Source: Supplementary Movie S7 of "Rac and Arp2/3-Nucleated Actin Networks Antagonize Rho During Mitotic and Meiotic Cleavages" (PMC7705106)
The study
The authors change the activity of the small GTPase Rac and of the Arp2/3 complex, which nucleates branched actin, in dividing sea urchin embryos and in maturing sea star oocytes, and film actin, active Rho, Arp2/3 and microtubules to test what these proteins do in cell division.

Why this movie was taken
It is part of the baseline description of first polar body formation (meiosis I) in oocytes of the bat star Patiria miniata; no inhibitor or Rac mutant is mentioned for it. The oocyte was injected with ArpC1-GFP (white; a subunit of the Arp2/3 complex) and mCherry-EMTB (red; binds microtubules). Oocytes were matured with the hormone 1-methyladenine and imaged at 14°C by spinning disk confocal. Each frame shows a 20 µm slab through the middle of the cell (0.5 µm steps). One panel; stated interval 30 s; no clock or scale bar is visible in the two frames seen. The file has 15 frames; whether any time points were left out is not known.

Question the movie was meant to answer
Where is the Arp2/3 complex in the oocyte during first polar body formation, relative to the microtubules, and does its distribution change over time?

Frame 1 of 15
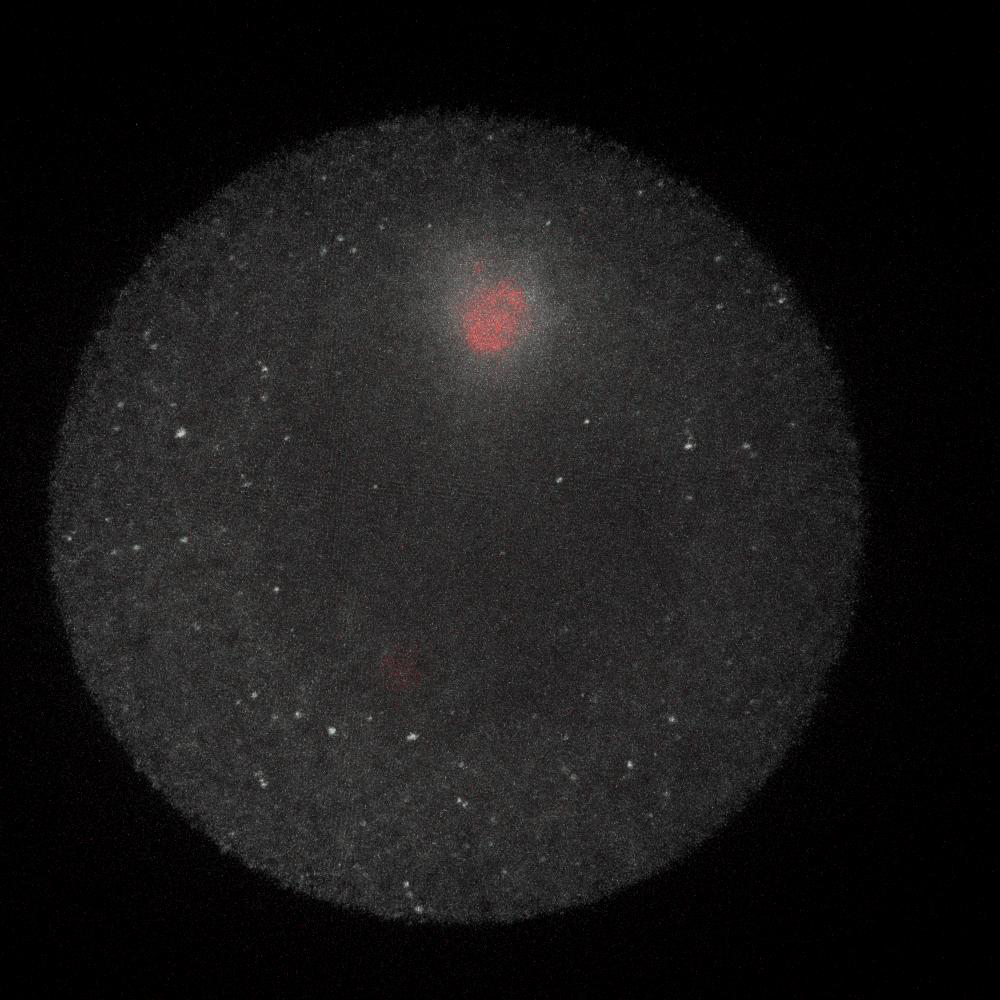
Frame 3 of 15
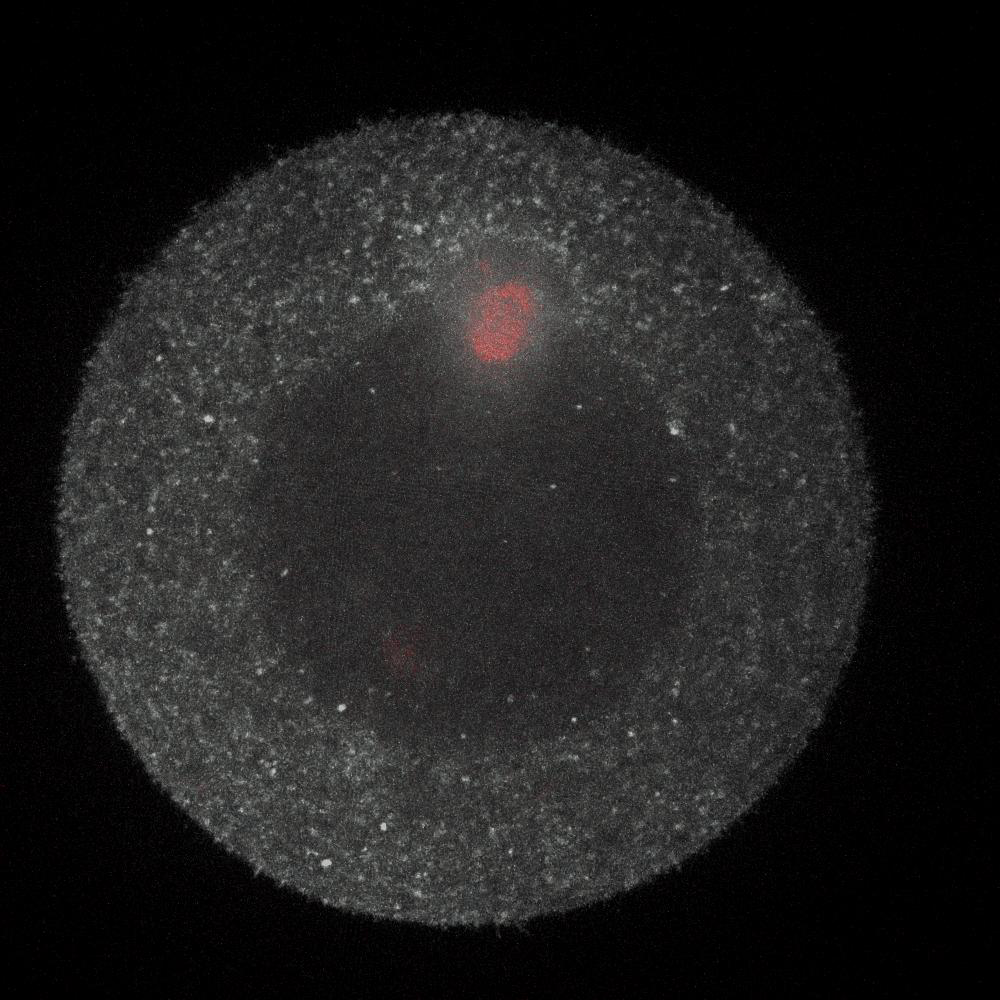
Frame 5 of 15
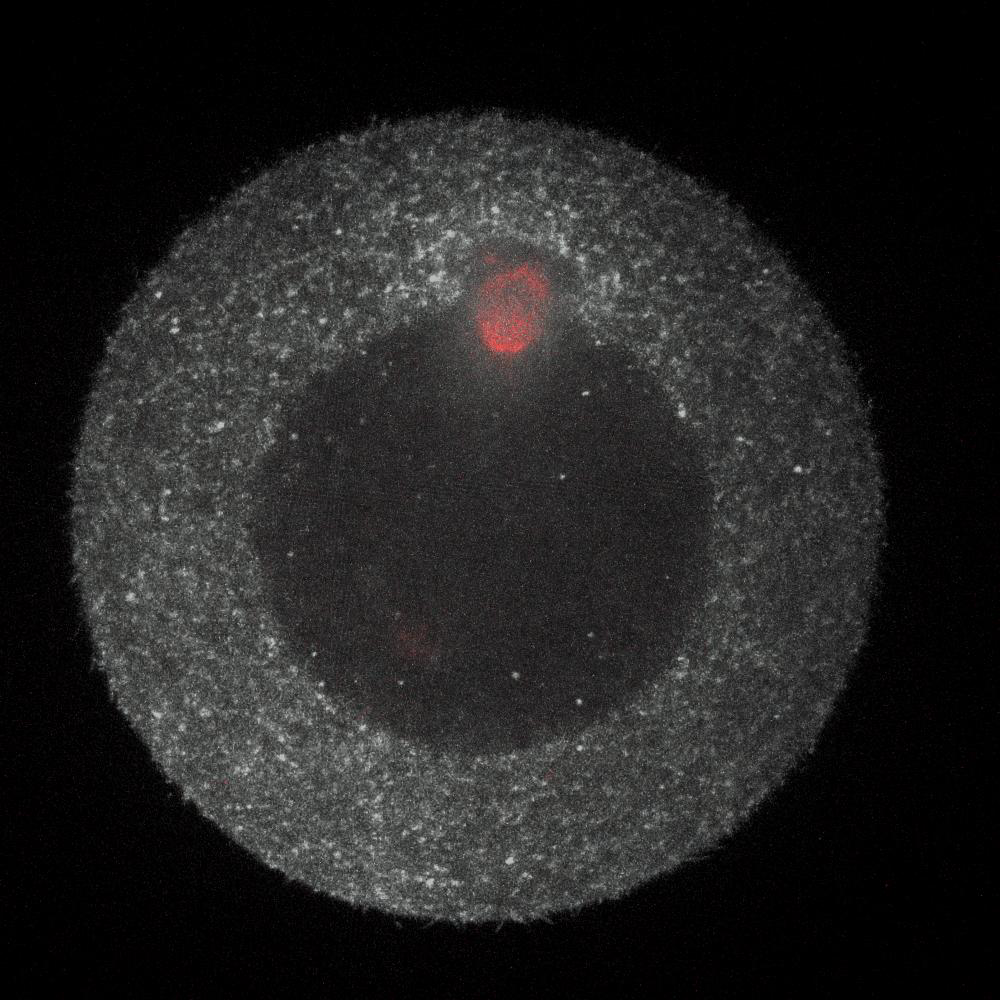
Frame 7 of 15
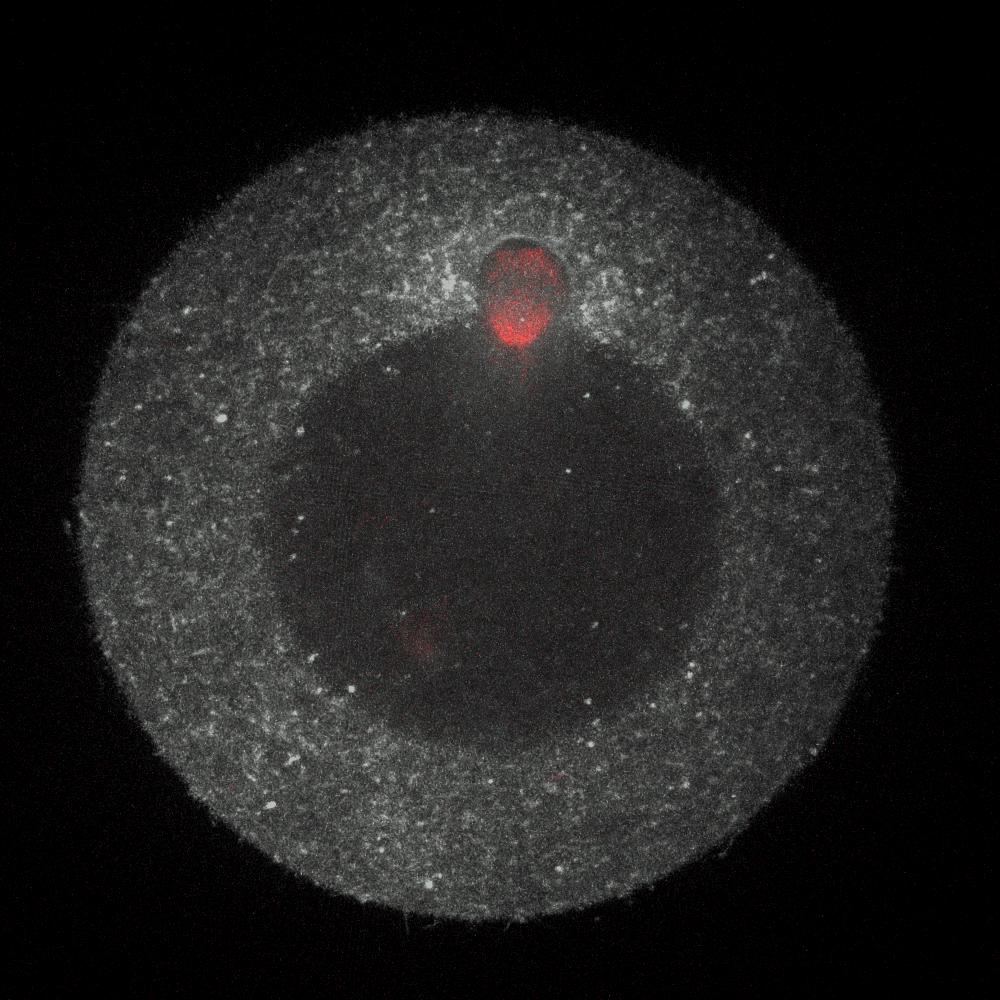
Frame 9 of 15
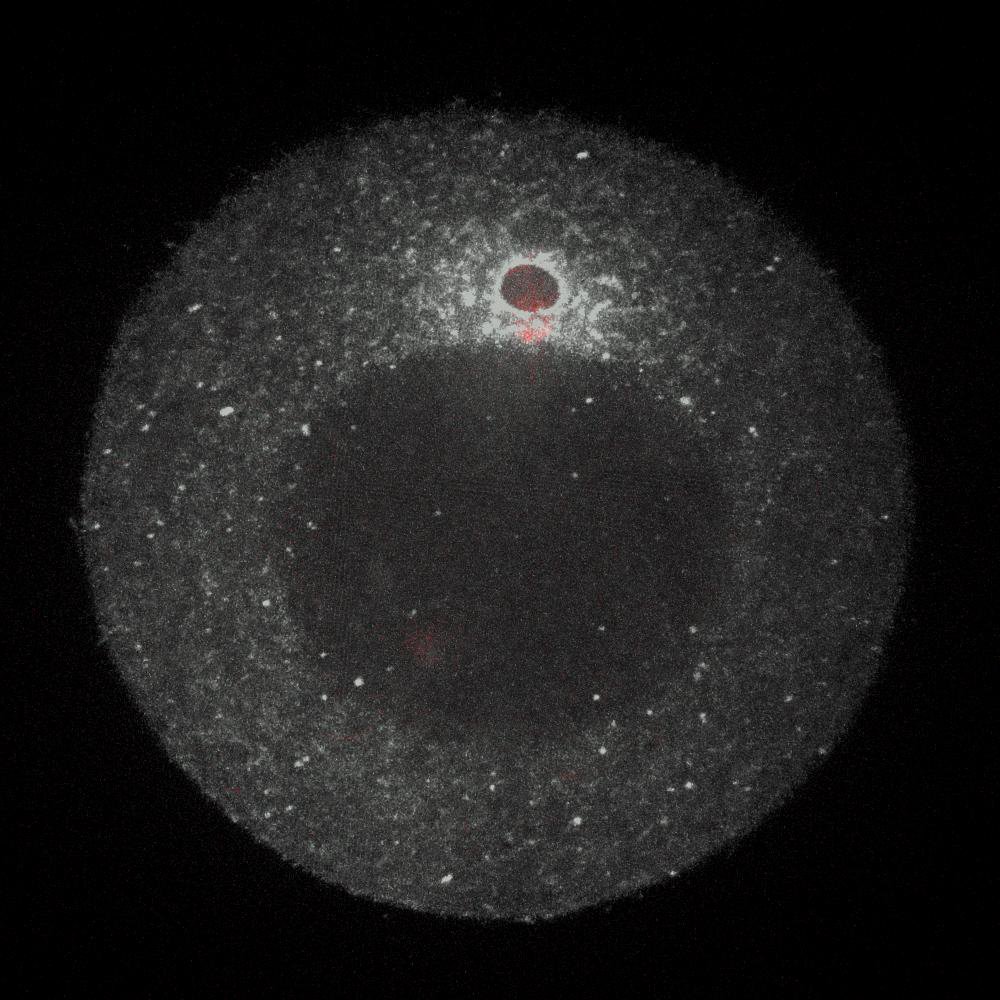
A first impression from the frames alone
The spindle-side cap is spared as soon as the cortex-wide signal rises. Seen: when puncta first fill the cortex (frame 3), the area around the microtubules is already puncta-poor. It becomes a sharply bounded clear dome by frame 7, and no frame shows a filled cap that later clears. Inference: the future polar body cortex may be refractory before activation (chromosome, Ran or centrosome cue, or prior Rac/Cdc42 polarity) rather than cleared by flow. Simple displacement by the spindle in projection remains possible. If the signal is Arp2/3, its absence from the cap argues against a model in which Arp2/3 fills the cap.

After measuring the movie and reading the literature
Rho signal sparse above one egg's meiotic spindle
In one sea star egg (a file labelled Arp2/3 that is the paper's active-Rho movie), the rising Rho signal is sparse over the division spindle from the first frame of the rise, and the polar body ring later closes there; whether the membrane itself lacks Rho is untested.

What the claim most needs was not available: single planes with a membrane marker, sampling of a few seconds, and a displaced spindle without Arp2/3 inhibition. The two other control Rho oocytes opened do not show an early gap. The claim is therefore limited to one cell.

The protein comes first. The file supplied as the ArpC1 movie matches the file supplied as the active Rho movie in every pixel of all 15 frames. Fig. 4A shows this same cell in its Active Rho row, while its ArpC1 row shows diffuse cytoplasm and then a bright protruding pole; the text agrees. The white signal is almost certainly rGBD-GFP, so the first reader's argument against an Arp2/3-filled cap falls.

The image pattern is there. At fixed radius, punctate contrast over the spindle is 2.6-4.0 in frames 3-7, against 4.3-14.6 at ten other angles. The zone follows the spindle tip and closes by frames 8-9. Cytoplasmic haze could hide puncta in a maximum projection. Transplanted puncta are nearly masked directly over the spindle in frames 3-4, but at the dome margin every transplanted patch would have exceeded what is seen in both frames; that margin test weakens to about half by frame 7.

One other oocyte, filmed for actin, has an actin-poor zone at frame 3 enclosed by actin-rich cortex. It also cuts against the claim: actin near the spindle is bright first and then lost, contrast at frame 3 is reduced and not absent, and the deficit beside the spindle is gone one frame later. Side-view Rho with WT Rac is continuous and bright over the apex. A 20 µm slab could hide a small hole, but this remains a count against.

The preferred reading is that Rho is low in the cortex over the docked spindle of this oocyte and the ring then closes there. Refractoriness, late arrival at the animal pole where cdk1 falls last, and projection are not separated. No cause was tested; a Rho GAP present at the cortex before Rho rises is a lead only.

In frog and mouse a Cdc42 outpocket with a RhoA ring is established, and the source pictures this patch without discussing it. What is left as new is the timing relative to the wave, in one cell. The duplicated supplementary file deserves correction.

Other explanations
1) Projection: tilted or bulging cortex leaves the slab, or the view is through cytoplasm. For: the dome opens onto the central dark disc in frames 3-7; side-view Rho shows no gap. Against: S5's zone is enclosed, though that is actin in another cell; here the zone exists before a visible protrusion. About 0.25 as main cause; not excluded.
2) Haze masking puncta in a maximum projection. For: insertion test near-uninformative over the spindle in frames 3-4. Against: dome margin r=256-270 lacks puncta that would show. About 0.15 alone; likely contributes at frame 3.
3) Late arrival: the wave ends at the animal pole, where cdk1 falls last (PMC5636809). Explains frame 3; does not by itself explain an empty cap beside a peaking rim. Not separable from refractoriness here; about 0.3 as cause of frame 3, and compatible with real sparing.
4) Filling and clearing within 30 s, or flow. For: the zone narrows, and S5 actin is lost from near the spindle. Against: no frame shows Rho puncta there. About 0.15.
The rivals overlap, so these figures need not sum to one.

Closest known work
Nearest opened: PMC5636809 (by passage): starfish, same kind of rGBD reporter, Rho band travelling vegetal to animal under a cdk1-cyclinB gradient; overall wave pattern unchanged without microtubules; protrusion independent of the wave. Left as new: only a Rho-sparse patch over the spindle during the rise, in one oocyte.
PMC7705106 (opened, the source): same images in Fig. 4A, patch not discussed.
PMC9206115 (opened by passage): P. miniata meiosis; RGA-3/4 (a Rho GAP) cortical near metaphase I when Rho is not, later in the polar body furrow. No sparing statement in the passages read.
PMC7760350 (opened by passage): its introduction reports a Cdc42/Arp2/3 outpocket in Xenopus and mouse and an Ect2/RhoA ring, citing Zhang et al. 2008 (not opened). Same segregation, other species, no whole-cell Rho wave.
PMC8448345 (opened; keyword hits gave only references) and PMC3690527 (abstract only): mouse, Cdc42 over the spindle, RhoA/Cdc42 opposing forces.

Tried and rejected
Signal is Arp2/3: rejected. S6 as a repeat: rejected, same pixels. Green-channel saturation: rejected. Pure radius effect: rejected, other angles at the same radius are full; other projection effects remain. The CK-666 oocyte in S13, spindle away from the cortex, has a continuous Rho band: not used as support, since Arp2/3 is inhibited and WT Rac with a docked spindle also shows no gap. Automatic outer edge in frames 7-9 (201 px) fails and was not used.

